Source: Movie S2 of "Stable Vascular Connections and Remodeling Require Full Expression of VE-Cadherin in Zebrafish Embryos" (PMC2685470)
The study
The authors inject zebrafish embryos with morpholinos that block splicing of VE-cadherin, an endothelial cell-cell adhesion protein, at low or high dose, and examine how the blood vessels and circulation develop compared with controls.

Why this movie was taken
It is the control reference for matching trunk recordings of low-dose and high-dose morphants. It shows the trunk of a living control embryo at 30 hours postfertilization (hpf); the text suggests it received the 5-base mismatch control morpholino, but the caption says only "control". The embryo was anaesthetised, mounted in 2% methylcellulose and filmed through a stereomicroscope with a colour video camera. Single panel, transmitted light, no fluorescent marker. Lateral view, anterior to the left. The caption identifies two trunk vessels: the dorsal aorta (upper) and the posterior cardinal vein (lower). There are 212 frames; frame interval, playback speed and scale are not given, and no clock is printed.

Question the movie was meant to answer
What is the state of blood circulation in the trunk vessels of a control embryo at this stage?

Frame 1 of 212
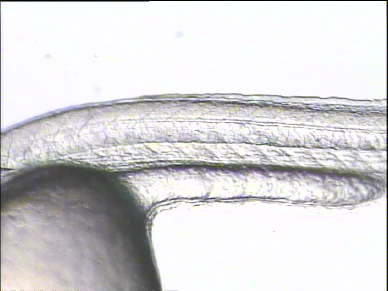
This is the trunk of a 30 hpf control zebrafish embryo, transparent enough for its circulation to be followed without a label. Tissue refraction outlines the neural tube along the back, the notochord as the clear rod beneath it, and the yolk ball tapering into the yolk extension. The two axial vessels run in the narrow strip between notochord and yolk extension, overlain by somite muscle: the dorsal aorta above, the posterior cardinal vein below.

In zebrafish generally, the heart starts driving blood through this loop at about 24–26 hpf. The aorta carries primitive red cells tailward, and the vein returns them toward the heart, while intersegmental sprouts are still joining and opening. Endothelial cells line these tubes and adhere through VE-cadherin at their junctions, so losing it could disrupt sprout connection, lumen formation or the heart itself. This embryo sets the normal flow against which the low- and high-dose morphants will be judged.

The trunk looks healthy, with a straight notochord, clear tissue, a well-formed yolk extension and no obvious oedema or pooled blood. Fine texture fills the vascular strip, but one still frame cannot separate blood cells from overlying muscle. Whether blood is flowing must be read from cells changing position in later frames.

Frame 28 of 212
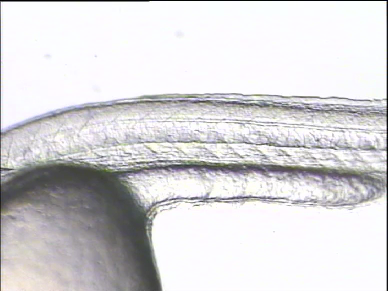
Blood is circulating through both axial vessels. Red cells stream tailward in the dorsal aorta just beneath the notochord and headward in the posterior cardinal vein just above the yolk extension, in two separate lanes. Muscle, notochord and yolk show no such travel, so neither twitching nor drift can mimic these opposite streams.

The heart drives the arterial stream in pulses. Aortic cells slow, then surge at about frames 7 and 23, roughly 16 frames apart; a surge carries them about a third of a somite length per frame, and they then decelerate without stopping or reversing. By frame 28 the second surge is fading. The vein runs more evenly, near one somite length in six to seven frames, probably because the pulse is damped on its way through the tail vessels.

A continuous loop means that the heart, aorta, tail connection and vein are all open. No pooled blood is visible.

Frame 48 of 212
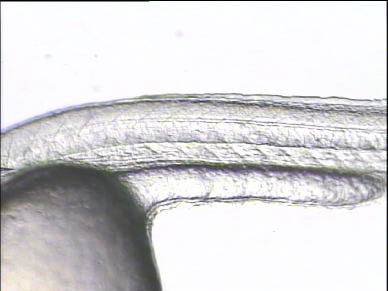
The heart delivers one more full pulse to the trunk. Aortic red cells idle tailward until about frame 37, surge from about frame 38 to a peak near frame 41, then decelerate; by frame 48 they are again near their slowest. This upstroke follows the last by about 15 frames, so the rhythm is regular so far.

Venous cells keep returning headward throughout and vary much less in speed, as expected if the resistance and stretch of the vessels between artery and vein absorb most of the pulse. The aorta keeps moving between surges, so pressure does not fall low enough to stop or reverse flow; elastic recoil of the young artery could help, but the movie does not show wall movement.

The vascular strip neither widens nor darkens, and no blood collects beside it. Unobstructed flow with no visible leak fits intact endothelial junctions, although it does not test VE-cadherin directly.

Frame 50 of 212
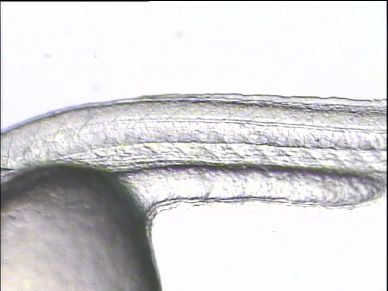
Aortic red cells are in the slowest part of the heart cycle. They creep tailward by only about a fifth of a somite length over these two frames, while venous cells travel about a third of a somite length headward, so the vein is briefly the faster vessel.

The broken mottling beneath the notochord is made by these slow cells. Each one moves little during a camera exposure and stands out sharply against the muscle; in a surge the same cells blur and the strip looks smoother. The mottling therefore marks the interval between ventricular pushes, probably diastole, and not a sudden arrival of cells.

Individual dark cells and small clumps can be followed from one frame to the next here. Flow slows but does not stop between beats, and no pooled blood appears beside the vessels.

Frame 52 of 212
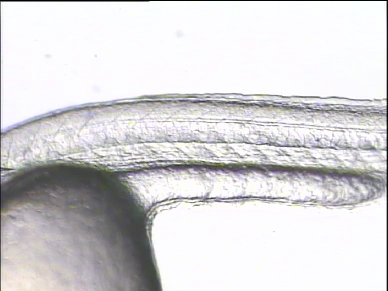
Aortic red cells are still drifting slowly tailward between beats, covering about a fifth of a somite length in these two frames, with the next push only about to begin. Venous cells continue headward at a slightly higher speed. The same dark cells can be followed across the interval, each displaced a little toward the tail in the aorta.

The strip looks somewhat smoother at frame 52, yet aortic speed has hardly changed, so this softening is a video effect and not a change in blood flow. The notochord, yolk and body outline hold still, so muscle contraction is not involved.

The low but continuing arterial flow shows that the aorta carries cells through the whole beat. No blood has pooled.

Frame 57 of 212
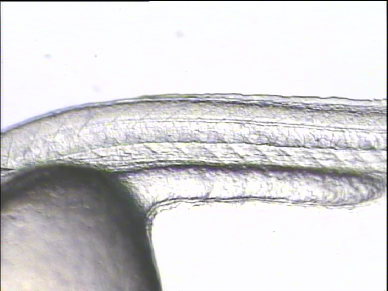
The heart sends a new pulse down the aorta. Red cells that were creeping at frame 52 accelerate more than threefold and reach nearly their top speed by frame 57, travelling a little over one somite length tailward in five frames. Venous cells cover about three quarters of a somite length headward with little change of speed, so the ventricular push is felt mainly on the arterial side.

The aortic grain fades and the oblique somite boundaries become easier to trace as the cells speed up, because fast cells smear during each exposure while the stationary muscle stays sharp. The markings in the notochord keep their pattern, which confirms that the change belongs to the blood.

This is the fourth surge of the recording, again about 15 frames after the last. No blood collects beside the vessels.

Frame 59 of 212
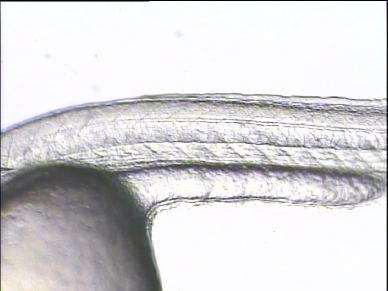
Aortic red cells are just past the peak of the pulse and still moving fast, covering nearly two thirds of a somite length tailward in two frames. Venous cells move about a third of a somite length headward over the same frames, roughly half as far.

The strip looks smooth and the somite boundaries clear because the fast cells are smeared; the vessel is not empty. A slight change of texture in the yolk extension as well comes from the video, but it cannot produce opposite travel in two neighbouring lanes.

The forward push of the ventricle is now giving way to deceleration. The trunk stays still and no blood pools beside the vessels, so the pulse passes without visible obstruction or leakage.

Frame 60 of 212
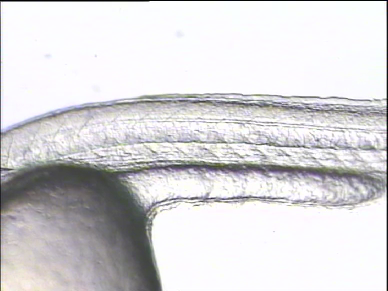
Aortic red cells are slowing after the pulse but still advance about a fifth of a somite length tailward in this single frame, and venous cells move nearly as far headward. At this moment the two streams have almost equal speeds in opposite directions.

The sudden sharpening of grain along the whole strip is not a blood event. The notochord and yolk extension change in the same frame, so it comes from the video, including a very small shift of the whole image. The travelling cells are the evidence for flow, and they continue through it without a jump.

The fall in arterial speed after a sharp rise fits the end of ventricular ejection, although the heart itself is outside this view. No blood has pooled.

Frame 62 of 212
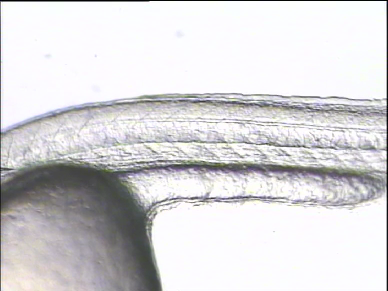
Aortic red cells continue to decelerate after the pulse. They move a little over a third of a somite length tailward in these two frames, at less than half their peak speed, while venous cells move about as far headward. The arterial stream has now dropped to the speed of the vein.

Slower cells smear less, so separate dark cells in the aorta are easier to pick out than they were at the peak, and several can be followed from frame to frame. The remaining softening of the grain reflects the video and should not be read as a loss of cells.

The beat is set by the acceleration and slowing of cells, with a spacing near 15 frames, and not by the mottled or smooth look of the strip. The trunk stays still and no blood pools beside the vessels.

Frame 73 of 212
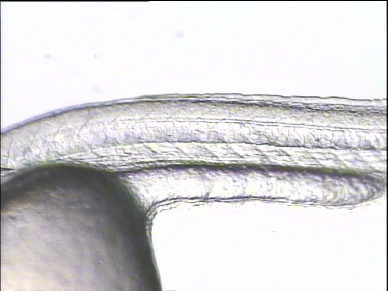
The aorta passes through its slow phase and receives another pulse. Tailward speed falls to its minimum near frame 65, climbs from about frame 68, peaks around frame 71 and is still high at frame 73. The arterial cells travel more than two somite lengths in this interval and the venous cells about one and a half the other way.

The fading of the grain by frame 73 follows from this surge: rapidly moving cells smear into an even background, while the stationary notochord cell walls stay crisp. It does not mean fewer red cells.

The surge starts about 14 to 15 frames after the one before it, close to the earlier spacing, so the heartbeat remains regular. The trunk stays still, and no blood pools beside the vessels or over the yolk.

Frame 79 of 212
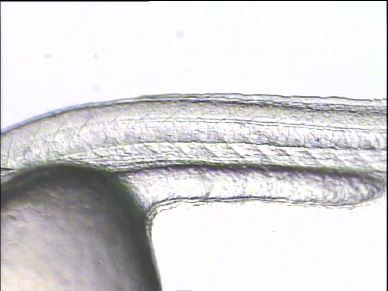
Aortic red cells decelerate through the second half of this heartbeat. Their tailward speed more than halves between frames 73 and 79, and as they slow they smear less, so the grain just beneath the notochord sharpens again. The cells were present all along; only their speed changed. Venous cells hold a steadier headward pace, about one somite length over these six frames.

No red cells can be seen climbing between the somites toward the back, although cells in the aorta and vein are plain. Most primary intersegmental vessels in zebrafish are not perfused until venous sprouts, which start at about 30 to 32 hpf, connect to them [PMC6737902]. Their apparent silence at 30 hpf is therefore expected. A rare or very faint cell could still be missed. The trunk remains still, with no pooled blood.

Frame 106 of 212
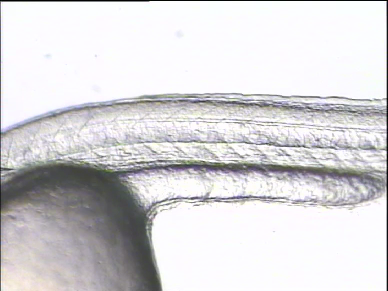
The heart drives two more regular pulses through the aorta. Tailward surges begin at about frames 83 and 98, with slow phases near 80 and 95, and aortic cells travel between five and six somite lengths over the interval. Far along the trunk the surge appears at most about a frame or two later than near the yolk ball, so the push spreads along the vessel much faster than the cells themselves move.

In the posterior cardinal vein, cells stream headward for about four somite lengths at a steadier speed that rises and falls only slightly with the beat. The faint lengthwise streaks low in the strip do not travel with them. They are fixed, and could be the vein's wall or a neighbouring border such as the pronephric duct.

The trunk has not twitched, and the vascular strip has not widened. No blood has collected, so outflow through the vein keeps pace.

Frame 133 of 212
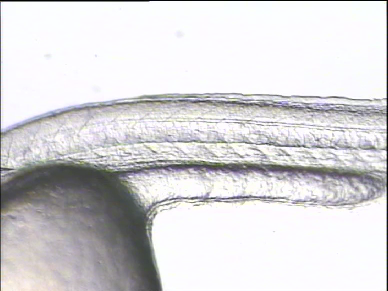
Circulation continues at an unchanged pace. Two further pulses reach the aorta, beginning at about frames 114 and 129, so the spacing of about 15 frames is maintained. At frame 133 the arterial cells are just past the second peak and still moving fast. They travel about five somite lengths tailward over the interval, while venous cells return about four somite lengths headward.

The faint lengthwise lines low in the strip remain in place as venous cells stream along them, so they are fixed structures and not smeared cells.

Steady arterial supply and venous return, with no widening or darkening of the strip, show that neither vessel is backing up. No blood gathers beside the vessels or over the yolk, so gross haemorrhage is also absent from this view.

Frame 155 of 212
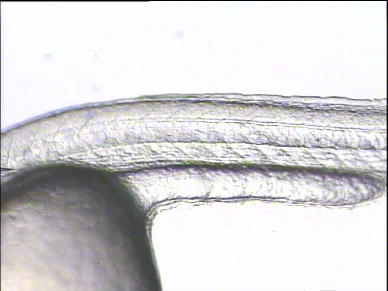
The aorta goes from the end of one pulse through another complete one. Arterial cells slow to a minimum near frame 140, surge from about frame 144 to a peak near 147, and are close to their slowest again at frame 155. The more broken grain at that point marks slow, sharply resolved red cells, as at frame 50, and not a change in their number.

Venous cells stream headward throughout, covering between three and four somite lengths against a little over four in the aorta. Their speed swings far less within each beat.

The notochord cell walls sharpen and soften slightly without moving, which is a video effect too small to account for the travelling cells. The trunk stays still and no blood pools.

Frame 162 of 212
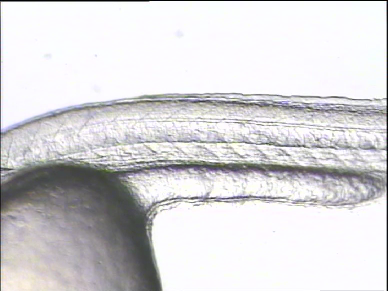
A new pulse overtakes the slow aortic stream. At first the red cells creep tailward and stand out as separate dark marks; from about frame 159 they accelerate, and by frame 161 to 162 they move about a third of a somite length per frame. The arterial cells cover about one and a third somite lengths in these seven frames, and the venous cells about one the other way.

The broken grain fades as this happens because the fast cells smear, leaving the overlying oblique somite boundaries clear. The notochord cell walls, which do not move, stay crisp. The smoothing therefore reports faster flow, the opposite of a pause.

The slow and fast phases alternate as in earlier beats, with no missed pulse. The trunk stays still, and no blood pools beside the vessels.

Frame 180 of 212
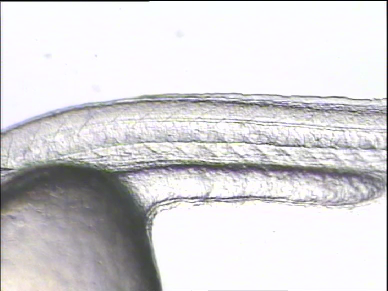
The heart continues its regular rhythm. Aortic red cells decelerate from the previous pulse to a minimum near frame 170, surge from about frame 174 to a peak near 176, and are slowing again by frame 180. They travel about four somite lengths tailward, while venous cells return nearly three somite lengths headward in a steadier stream.

The crisper view around frame 171 coincides with the slow phase, when aortic cells are sharply resolved. The lengthwise lines low in the strip stay where they are and belong to fixed tissue along the vein.

Even at their slowest the arterial cells keep advancing, which separates this embryo clearly from stasis, where cells would stay in place. No blood pools beside the vessels, so the two streams show an open loop with no visible backup.

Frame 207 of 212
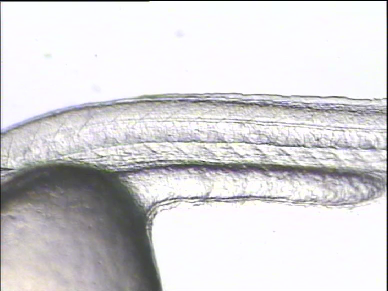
Two more pulses pass down the aorta, starting at about frames 188 and 203, and at frame 207 the arterial cells are again near peak speed. Over the interval they travel about five somite lengths tailward and venous cells about four headward. The smoother strip and clearer somite boundaries at frame 207 fit fast, smeared cells.

The rhythm has stayed near 15 frames per beat throughout, with no pause or missed beat. Flow here is shown by the moving cells themselves. This matters because a healthy-looking trunk alone would not prove it: zebrafish embryos can survive for several days without circulation [PMC7554775].

The faint lengthwise line above the yolk extension remains fixed. No pooling or swelling has appeared, so there is no sign of gross leakage or backup.

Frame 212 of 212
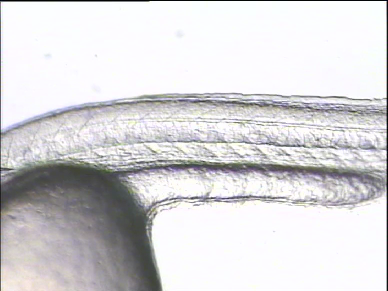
The recording ends with blood still circulating. Aortic red cells decelerate after the last pulse, from near peak speed to less than half of it, covering a little over one somite length tailward in five frames. Venous cells continue headward for about three quarters of a somite length. The grain beneath the notochord gains contrast again as the cells slow.

This control therefore gives the morphants a reference for flow as well as form. Many cells fill both axial vessels, arterial flow is pulsatile and tailward, venous flow is steadier and headward, and neither stops. The trunk never twitches, and no blood pools or vascular swelling appears.

Speeds can be given only in somite lengths per frame, because neither the scale nor the frame interval is known. The pulse stands for the heartbeat by inference, as the heart lies outside the view.

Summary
In this 30 hpf control, blood circulates continuously through the trunk. Red cells run tailward in the dorsal aorta just beneath the notochord and headward in the posterior cardinal vein just above the yolk extension, in two lanes of opposite travel. The stationary notochord, yolk and somite boundaries show that the motion belongs to the blood.

The aortic stream is pulsatile. From frame 1 to 212 there are 14 surges, about 15 frames apart (frames 7, 23, 38, 54, 68, 83, 98, 114, 129, 144, 159, 174, 188 and 203), with no missed beat. Cells creep at about one twelfth of a somite length per frame between surges and reach about a third at the peak, without stopping or reversing. The venous stream is steadier, near 0.15 somite length per frame, and its small rise follows the aortic peak by about three frames.

The changing grain follows this cycle. Slow aortic cells are sharp (frames 50, 155) and fast ones smear (frames 57, 162). A few brief changes, as at frame 60, come from the video. No blood pools and the vascular strip does not swell.

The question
The movie answers it: trunk circulation is established and active, with regular pulsatile arterial flow, steadier venous return and no visible obstruction or haemorrhage. Opposite streams show that the loop is complete, although the tail connection and the heart lie outside the view. In the companion movies, the heart of a control embryo beats with the same spacing of about 15 frames, a mild morphant has flow in the same directions with sparser cells, and a severe morphant shows no travelling cells in the trunk. The difference between control and morphants can therefore be judged from moving cells. Speeds in micrometres per second and beats per minute remain unknown, because scale and frame interval are not given. The movie does not report VE-cadherin itself, and good flow is only consistent with sound junctions.

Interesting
1. The pulse is strong in the aorta and weak in the vein. Arterial speed varies more than fourfold within a beat and venous speed by roughly a quarter; this contrast is certain. Damping by vessel stretch and resistance in the tail is the probable cause. Fast imaging of wall diameter and cell speed along the loop would test it.

2. No red cells appear between the somites although axial cells are plain. The intersegmental vessels are probably not yet perfused, as most are not until venous sprouts connect to them [PMC6737902]; confidence is moderate. Imaging labelled endothelium and red cells from 28 to 36 hpf would show when each vessel opens.

3. A faint lengthwise line stays fixed low in the vascular strip while venous cells stream along it. It could be the vein's wall or the pronephric duct; that it is fixed is well supported, but its identity is unknown. Separate endothelial and kidney reporters would tell.

